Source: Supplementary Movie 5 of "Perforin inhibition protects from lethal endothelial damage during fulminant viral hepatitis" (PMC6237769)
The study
The authors build a mouse model of virus-induced, CD8 T cell-mediated hepatitis. They transfer OT-I T cells, which recognise ovalbumin (OVA), infect the mice with recombinant adenovirus that targets hepatocytes, and examine the liver tissue, its vessels and its blood perfusion.

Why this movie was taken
It is the control condition for intravital imaging of liver blood flow. A living, anaesthetised wild-type mouse received 7x10^6 naive OT-I T cells and 1x10^9 PFU of AdTL, an adenovirus encoding tdTomato and luciferase but no OVA, and was imaged 3 days later. A companion movie uses the OVA-encoding virus AdTOL. The liver was exposed and touched to a glass slide, and filmed by epifluorescence. Fluorescent anti-GP1bβ antibody (2 µg, i.v.) labels platelets to visualise blood flow in the hepatic sinusoids. The movie is a single panel displayed in green; the field of view differs between the first and last frames. No clock or scale bar is shown, and the frame interval is not stated.

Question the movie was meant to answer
How does blood move through the liver sinusoids in this condition, and is the movement similar across the field?

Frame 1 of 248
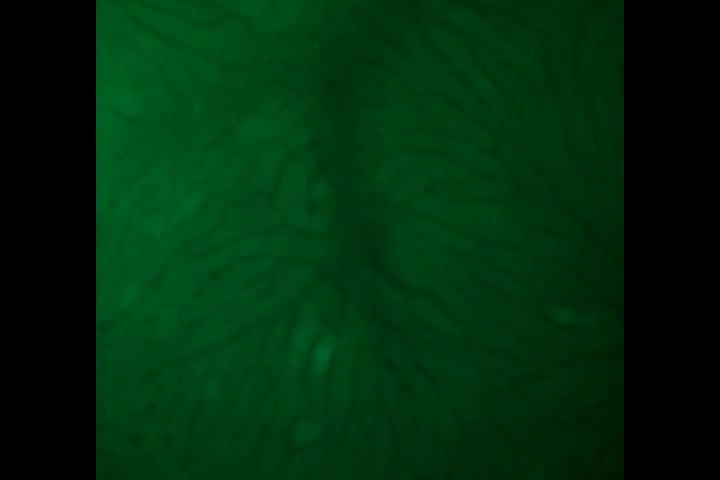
This is the surface of a living mouse liver, where plates of hepatocytes alternate with sinusoids, capillaries lined by fenestrated endothelium. In normal liver, portal venules and hepatic arterioles feed the sinusoids, and the blood drains inward to a central vein, exchanging nutrients, oxygen and proteins with hepatocytes on the way. Here dark, branching channels run between paler hepatocyte plates and meet a broad dark trunk. That radial pattern marks a larger vessel serving this parenchyma, but it fits a portal venule giving off sinusoids as well as a central vein collecting them; only flow direction can decide. The vessels probably look dark because haemoglobin absorbs light, while hepatocytes glow weakly, most likely by autofluorescence.

Anti-GP1bβ marks platelets, which serve as tracers carried along with the red cells. Only a few faint specks could be platelets in this frame; the larger, blurred bright patches are closer to hepatocyte size and their identity is uncertain.

AdTL infects hepatocytes but supplies no OVA, so the transferred OT-I cells should have no cognate target on them. The movie therefore tests perfusion with virus and T cells present but without OVA-specific attack. The sinusoidal network looks continuous and open on both sides of the trunk, with no obvious large platelet aggregates, but a single still cannot show whether blood is moving.

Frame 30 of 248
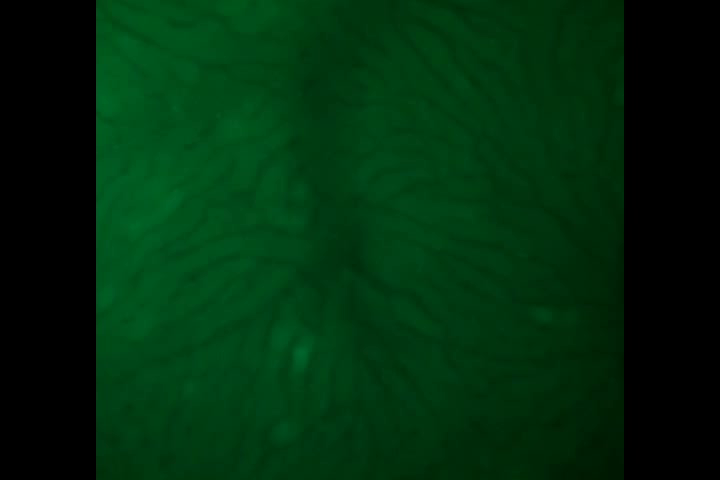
The first trunk is delivering blood to the hepatocyte plates around it. While the tissue is still, about half a dozen pinpoint specks of platelet size can be followed along sinusoids on both flanks, and all move away from the trunk. Outward flow makes it a supplying vessel, most likely a portal venule, rather than a central vein. These platelets advance only about 0.05–0.2 of the plate-to-plate spacing per frame. They may be the slow minority, because faster ones would be blurred or missed, so this is not the mean blood speed.

The liver also moves as a whole. It dips and recovers briefly near frames 18–22, as a breath would cause, and around the same time begins a separate steady sideways slide, which should not be read as blood flow.

The bright patches travel with the surrounding plates and keep their spacing, so they are fixed in the tissue and are probably brighter hepatocytes or other resident cells, although static platelet clusters are not excluded. One speck beside the trunk's territory stays in place throughout and is probably a lodged platelet or fixed material. No sinusoid fills with accumulating platelet signal, so there is no sign of new large aggregates.

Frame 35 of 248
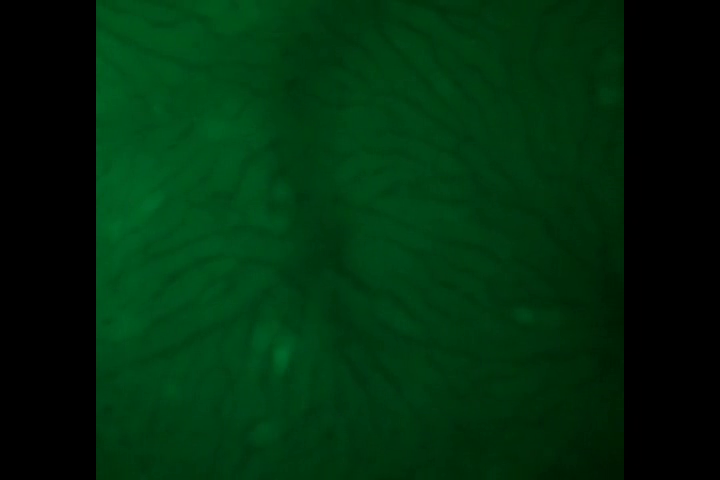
The first trunk goes on supplying its sinusoids while the whole liver surface glides sideways. Hepatocyte plates, sinusoids, trunk and bright patches all move by about the same amount, and another patch enters at the edge. The steady drift does not reverse, which favours a field change or slow tissue slippage over breathing.

Once that shared motion is discounted, a few small specks still advance along sinusoids, on both flanks and away from the trunk, the fastest by about a quarter of the plate spacing per frame. They are probably labelled platelets carried in blood leaving a portal venule, which continues the outward flow seen earlier. The paths are short and the tissue is moving, so the speeds are rough.

The sinusoids keep their branching and approximate calibre, with no visible narrowing or new gap, and stay dark as red-cell-filled lumens would. Small changes in contrast along them are no larger than the softening of focus. No new platelet aggregate appears.

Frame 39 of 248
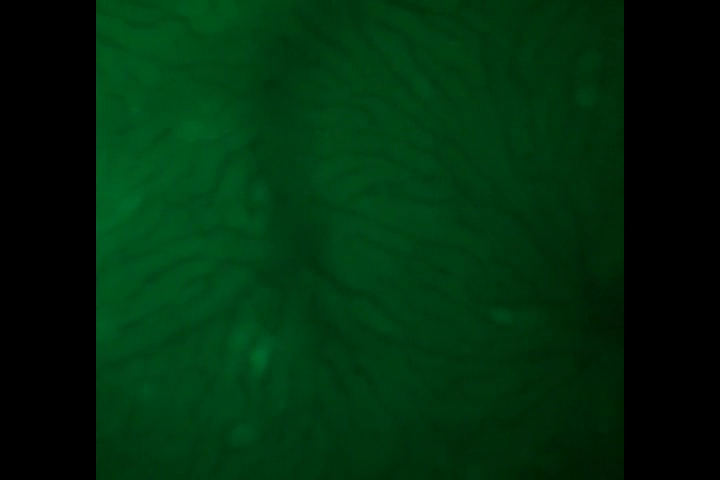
The first trunk still sends blood outward, with no visible change in its sinusoids, as the exposed liver keeps gliding past in the same direction. Relative to the hepatocyte plates, a speck on each flank moves away from the trunk by roughly a fifth of the plate spacing per frame, as platelets entering sinusoids from a portal venule would. The paths last only a few frames, so each is modest evidence, but both agree with the earlier outward flow.

Plates, sinusoids, trunk and bright patches advance together by nearly equal steps with no reversal, which further favours a deliberate field change or steady slippage over breathing. Within the moving tissue, the sinusoids on both sides still join the trunk through the same branches and keep their calibre, so the endothelial tubes are not visibly collapsing or being plugged.

The paired bright patches beside the trunk keep their shape and spacing, supporting resident cells, although firmly stuck platelet clusters would do the same. A dark area is emerging at the far edge of the field; it may be a neighbouring vessel, but uneven illumination could also explain it.

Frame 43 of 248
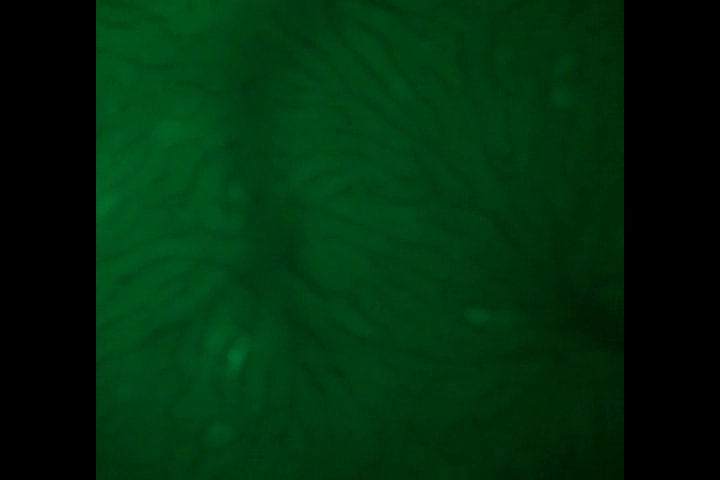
Blood continues to leave the first trunk while the liver glides the same way in slightly uneven steps. Close to the paired bright patches, a probable platelet travels along the adjacent sinusoid away from the trunk, covering about a fifth of the plate spacing per frame relative to the plates. It passes the patches without stopping, so they are not visibly blocking that lumen. Sinusoids on both sides keep their branch points and approximate width, and nothing suggests that a vessel is collapsing or that platelets are piling up.

At the leading edge, the dark area travels with the hepatocyte plates and slightly paler tissue begins to show beyond it. That weakens my earlier alternative of uneven illumination and favours a second vessel, although this side remains dim. Sinusoids run from the first trunk's territory toward it. If it is a vessel, the outward flow from the first trunk makes a draining central vein a reasonable candidate, but a second supplying vessel is not excluded because no platelet is yet seen reaching it.

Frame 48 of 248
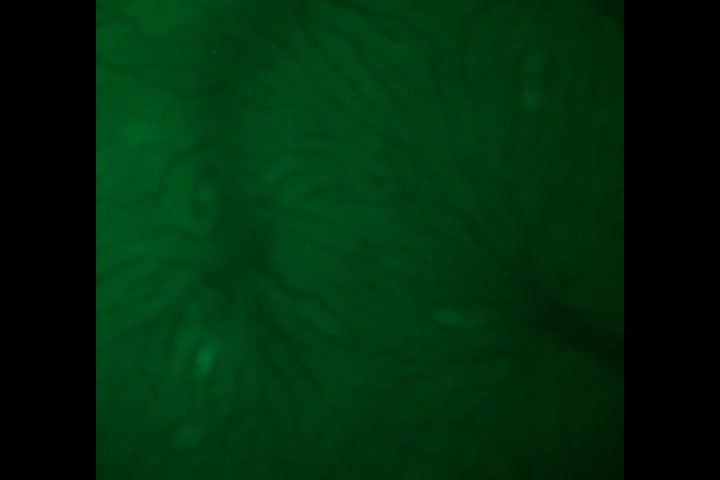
The liver surface now brings a second large vessel into view, while the sinusoids around the first trunk keep their branching and approximate calibre. What was a dark edge is now an elongated trunk that tapers toward the first vessel's territory, with paler parenchyma on both sides and sinusoids bending toward its tip. This makes a real vessel much more likely than uneven illumination, and the hepatocyte plates between the two trunks probably share a continuous sinusoidal bed. Because blood was moving out of the first trunk earlier, the second could be the drain for this bed, but shape alone does not prove it.

Plates, trunks and bright patches move together in the same direction, in slightly uneven steps, so this movement is tissue displacement. A few pinpoint specks, including one near the first trunk, are small enough to be platelets, but none can be followed reliably against the plates while the tissue moves this fast. Flow in this interval is therefore unmeasured, and no new platelet aggregate or vessel narrowing is visible.

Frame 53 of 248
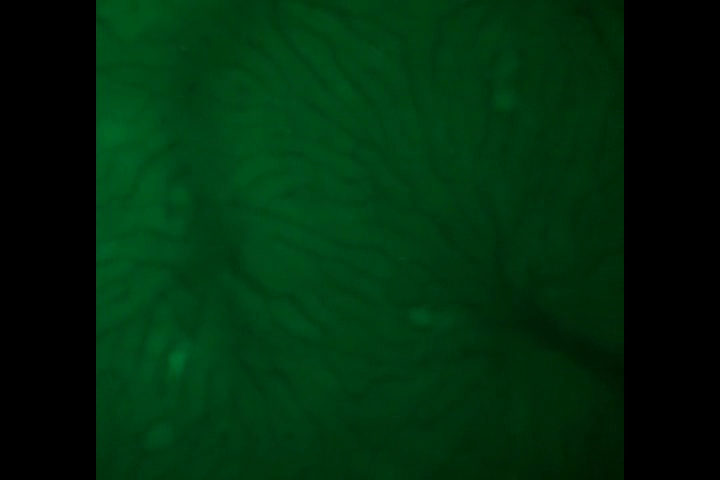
The two large vessels now look like neighbouring ends of one continuous sinusoidal bed. As the liver keeps gliding the same way, more of the second trunk comes into view, and its tip is clearly a junction: a narrow channel joins from one side, and sinusoids from the intervening parenchyma curve in toward it. Sinusoids also fan out from the first trunk, which was supplying blood earlier, so the hepatocyte plates between them probably lie along a path toward the second vessel. That would make the second a central vein, but no platelet is seen arriving.

Two pinpoint specks, one near the first trunk and one between the vessels, have close counterparts displaced about as far as the plates. If they are the same specks, they are lodged platelets or fixed autofluorescent material rather than freely flowing platelets, so the speck I considered a possible platelet is a poor flow tracer. Sinusoidal calibre is unchanged and no large aggregate forms. Flow in this interval cannot be measured.

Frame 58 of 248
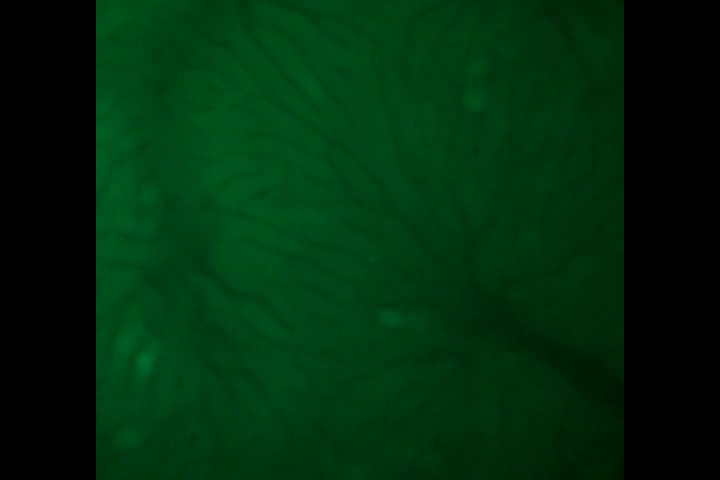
The sinusoidal bed between the two large vessels stays open while the liver keeps gliding the same way in uneven steps, and the second vessel's branching becomes clearer. Narrow channels now reach its tip from at least three sides: the parenchyma facing the first trunk, the tissue above, and the far flank. It therefore exchanges blood with much of the surrounding hepatocyte plates. Some sinusoids leaving the first trunk head toward this junction, and since that trunk was sending blood outward, a portal-to-central path is the likeliest reading. Arrival at the junction has not been seen.

The speck between the vessels moves by the same amount as the plates and bright patches and can be picked up in most frames. That strengthens the case for an arrested platelet or fixed autofluorescent material. The speck near the first trunk has no clear counterpart now, so its fixed identity is less certain; it may have faded, defocused or detached.

Sinusoids keep their approximate calibre, and no aggregate grows. No platelet can be followed against the plates in this interval.

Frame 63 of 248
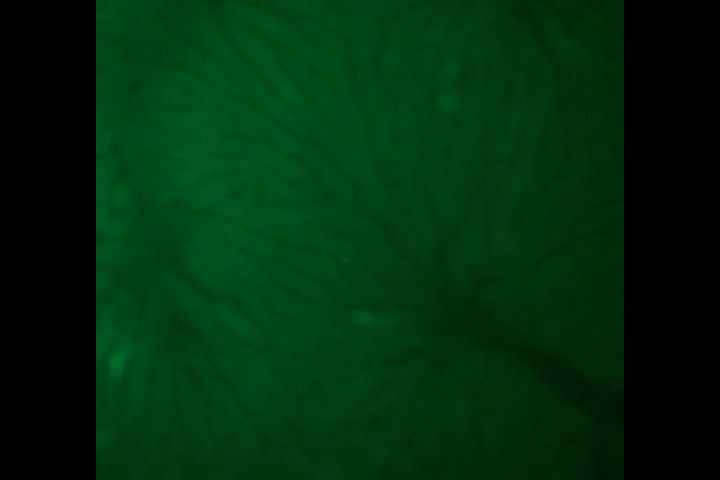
The sinusoidal bed shows no circulatory change; the liver keeps gliding the same way, now exposing more parenchyma on the far side of the second vessel. Sinusoids there also bend toward its junction, so this vessel serves hepatocyte plates on nearly all sides. With the first trunk supplying blood, such convergence fits a central vein, though terminal portal venules can also give off radiating sinusoids and no platelet is yet seen arriving.

The speck between the vessels shifts by the same distance as the neighbouring bright patches and plates, and its brightness varies on the way. That keeps it fixed in the tissue, as a lodged platelet or autofluorescent material. If it is a platelet, one arrested cell need not mean thrombosis: under basal conditions platelets make 'touch-and-go' contacts with Kupffer cells through GPIb and von Willebrand factor (PMC8976409).

Sinusoids between the vessels keep their branching and calibre, and no aggregate grows. No platelet can be followed against the plates while the tissue slides, so flow in this interval is unmeasured.

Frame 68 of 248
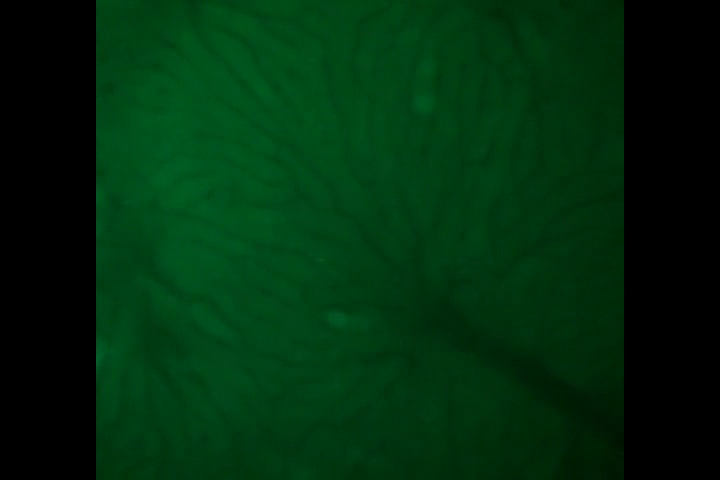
The sinusoidal bed shows no change in circulation. The liver keeps gliding the same way in uneven steps, and slightly sharper focus now shows long, nearly parallel sinusoids running between hepatocyte plates toward the second vessel's junction. They keep their branching and width, so the softer contrast earlier was probably optical rather than a loss of open lumen.

The speck between the vessels is visible throughout and keeps pace with the plates, so it remains an arrested platelet or fixed material, not a flow tracer. The two patches nearest the second vessel each have a rounded, brighter end and a fainter extension along the local plate. That cell-like size and alignment favour hepatocytes over platelet clots. Some could be AdTL-infected cells if tdTomato leaks into this channel, but that is a guess.

No platelet can be followed against the plates and no aggregate grows, so the route from the supplying first trunk to the second vessel is still inferred from anatomy, without a measured speed here.

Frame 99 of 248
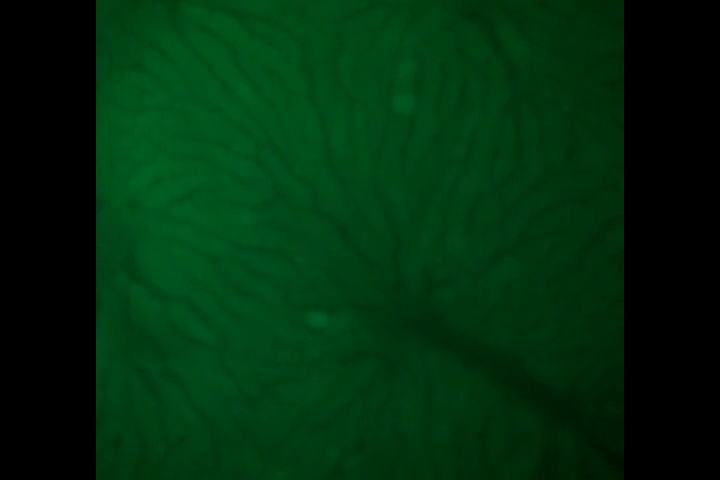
The sinusoids visibly carry blood into the second large vessel. From about frame 81 a bright, platelet-sized speck enters the long sinusoid running down from the upper parenchyma and travels along it toward the junction, crossing about seven plate spacings in 17 frames, or 0.4 of a spacing per frame. The liver has stopped sliding, so this is movement through a lumen. Arrival at this vessel and departure from the first one make the second a drain, most likely a central vein, and the first a portal venule. A second platelet near the first trunk moves outward at about a third of that speed, so flow is unequal between nearby sinusoids.

Plates and bright patches hold position apart from a brief excursion near frames 76–84, probably a breath. The patch lying farther from the vessel resolves into two rounded bodies in line along a plate, probably adjacent hepatocytes rather than a clot.

The speck between the vessels stays fixed and dims gradually from about frame 82. Bleaching of an arrested platelet is possible; a slight focus change is another explanation. Sinusoids stay open, with no visible narrowing or aggregate.

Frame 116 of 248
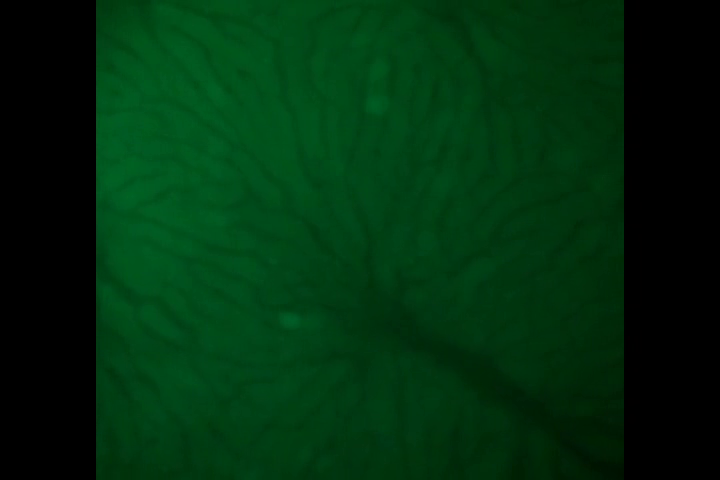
Blood keeps draining toward the second vessel as the liver begins to slide again. Two probable platelets in sinusoids close to the junction advance toward it, by about 0.2–0.3 of the plate spacing per frame relative to the plates, and another, slower one moves away from the first trunk's territory. This agrees with the portal-to-central direction seen while the tissue was still.

Hepatocyte plates, sinusoids, vessel and bright patches slide together in the same direction as before, slowly at first and then in somewhat larger steps, so the earlier halt was only a pause; an interrupted stage movement or slow tissue slippage are both possible.

Not every speck flows. Two faint ones, beside the second vessel's junction and in the parenchyma on its far flank, are displaced by the same amount as the plates, though both fade at times. They are probably lodged platelets or fixed autofluorescent material. Neither grows into an aggregate, and sinusoids still converge on the junction from several sides without visible narrowing.

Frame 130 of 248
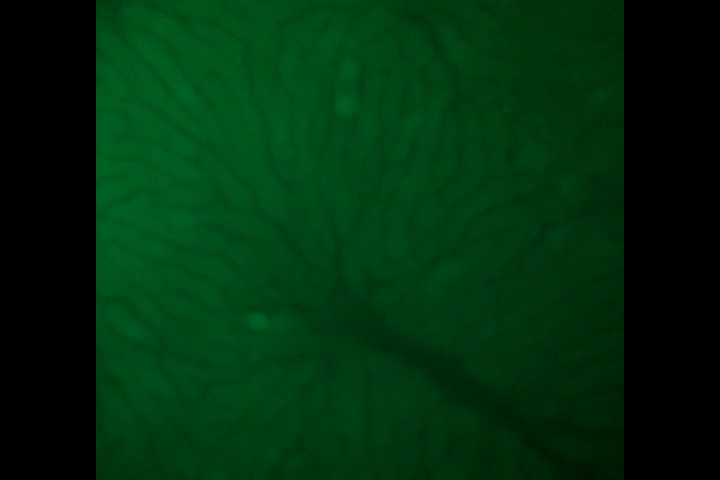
The sinusoidal bed between the vessels keeps conducting blood toward the second one. A probable platelet travels along a sinusoid from the first trunk's side toward the junction, at about a quarter of the plate spacing per frame relative to the plates. The path lasts only a few frames, so it supports the established direction rather than giving a reliable mean speed.

The liver keeps sliding past at a nearly constant rate with no pause or reversal. That steadiness favours a deliberate stage movement over tissue slippage or breathing, though slow, even slippage is still possible.

The two lodged specks noted earlier, beside the junction and on its far flank, hold their positions relative to the neighbouring patches and plates, although the first fades at times. Neither grows, so there is no sign of platelets being recruited to them. Long sinusoids between parallel hepatocyte plates still reach the junction with no clear change in calibre. A side channel also seems to meet the trunk on its far flank, as expected of a collecting vein joined by tributaries.

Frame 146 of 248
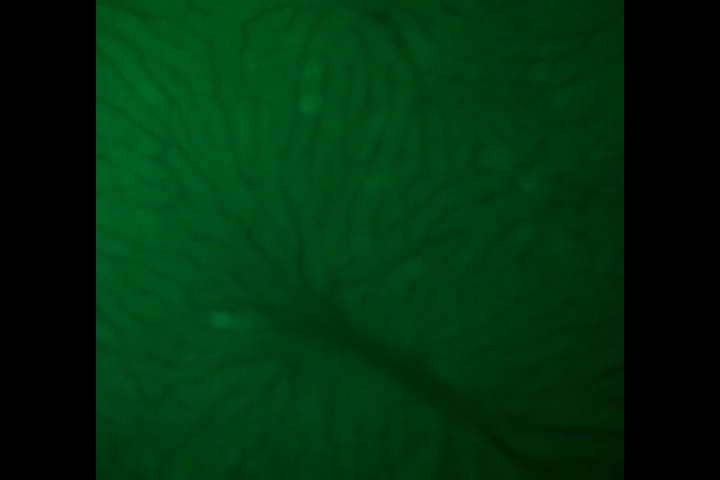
Blood still runs from the first trunk's territory toward the second vessel, and more of the drainage is revealed as the liver keeps gliding the same way. A probable platelet moves along a sinusoid leaving the first trunk's side by about a quarter of the plate spacing per frame, in the direction of the junction. Near frames 140–145, plates, vessels and patches shift slightly across the glide and then return, as a breath would cause.

The side channel suspected earlier now forms a clear fork with the second trunk, well away from its sinusoidal tip. With sinusoidal blood running inward, the fork is best read as two hepatic venous branches joining, although no platelet is followed inside the trunk itself.

Beyond the two aligned rounded bodies, sinusoids arch out from another dark spot and run between parallel hepatocyte plates toward the junction. That spot may be a further vessel at the other end of the same blood path, but its depth and identity are uncertain. Sinusoids keep their approximate calibre and no aggregate grows.

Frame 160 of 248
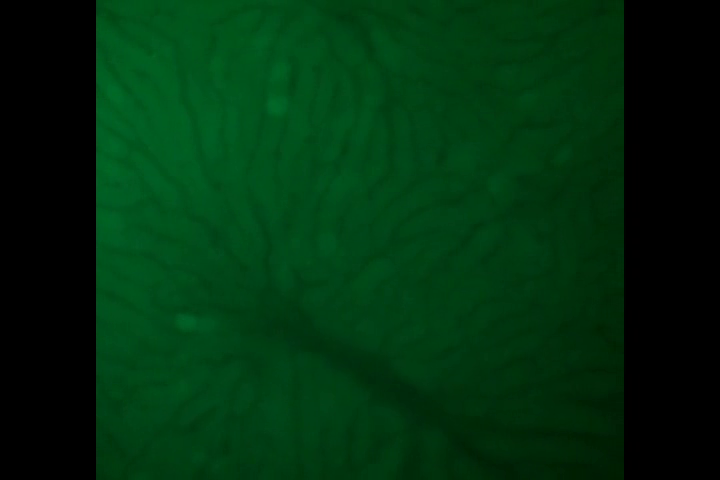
Several sinusoids are seen draining toward the second vessel at once. Around frames 146–158, about five probable platelets move relative to the hepatocyte plates, and all approach this vessel: most run in from the upper and first-trunk sides, and one slower cell comes from the parenchyma below. Inflow from separate sides is what a central vein should receive. Speeds range from about 0.1 to 0.4 of the plate spacing per frame, so sinusoids share a direction but not a pace; part of the spread may come from short paths and tissue motion.

The liver keeps gliding at a nearly constant rate with no reversal, so a steady stage movement fits best.

The dark spot beyond the two aligned rounded bodies now looks more like part of an arching channel, continuous with a sinusoid that bends down between the hepatocyte plates, so my suggestion of a further large vessel is weaker. On the far, dimmer flank, sinusoids border two rounded patches that keep pace with the plates, so these too are probably resident cells. Weak contrast there should not be read as poor perfusion. No aggregate grows.

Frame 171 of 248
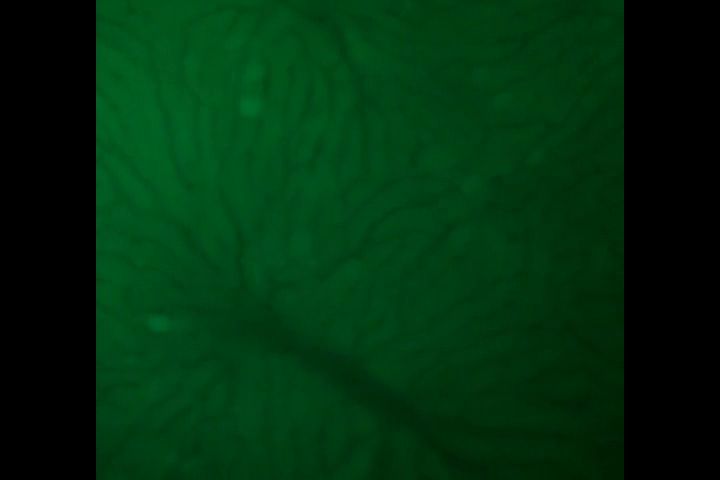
Blood continues to move down the sinusoids above the second vessel. Late in the interval a probable platelet travels along one of these channels toward the junction by about a quarter of the plate spacing per frame relative to the plates, in keeping with central drainage. The liver itself keeps gliding the same way at a nearly constant rate with no reversal, so steady stage movement still fits best.

The sinusoids joining the junction vary slightly in contrast: an oblique one beside the most prominent tortuous channel looks darker, fades and darkens again, but its course and approximate width persist. Passing red cells could vary the absorption in this way, since capillary haematocrit normally fluctuates, but small focus changes or compression would do the same, so the moving platelet is the firmer evidence of flow.

The arching channel beyond the two aligned rounded bodies stays continuous and dark. The rounded patches on the dim flank move with the plates, as expected of resident cells. No aggregate grows, and the single traceable platelet cannot show whether flow is even across the field.

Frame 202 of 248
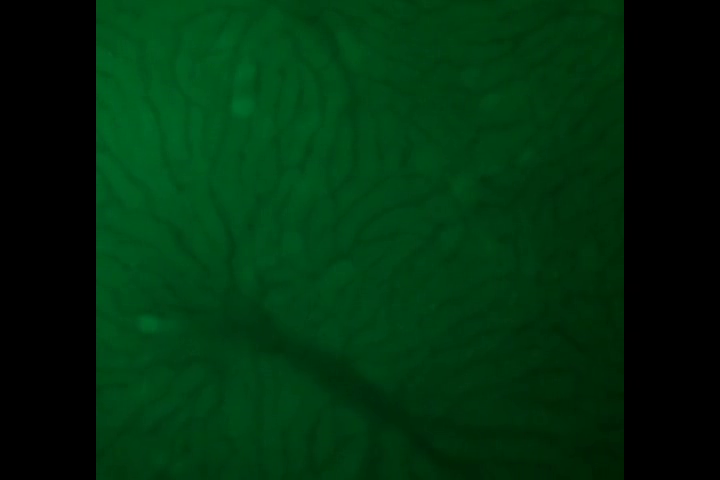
With the liver at rest from about frame 178, the inflow to the second vessel can be judged without tissue motion. Probable platelets move toward its junction early on, one beside the two aligned bodies and one from the first trunk's side. Through the rest, the fine moving signal in the sinusoids above and below the vessel also shifts toward it, and more weakly so does that on the dim far flank. Sinusoids on several sides are therefore perfused and share a direction, as expected around a central vein. The weaker result on the dim flank may reflect poor contrast, so it does not show slower flow.

Plates, trunk and rounded bodies stay in register to within a small jitter, so the view has stopped between moves of the field or the tissue has settled.

The sinusoids keep their branching and approximate width. Short stretches darken and fade in place, including an oblique link between neighbouring channels; passing red cells could explain this, but slight focus changes could too. No aggregate forms or grows.

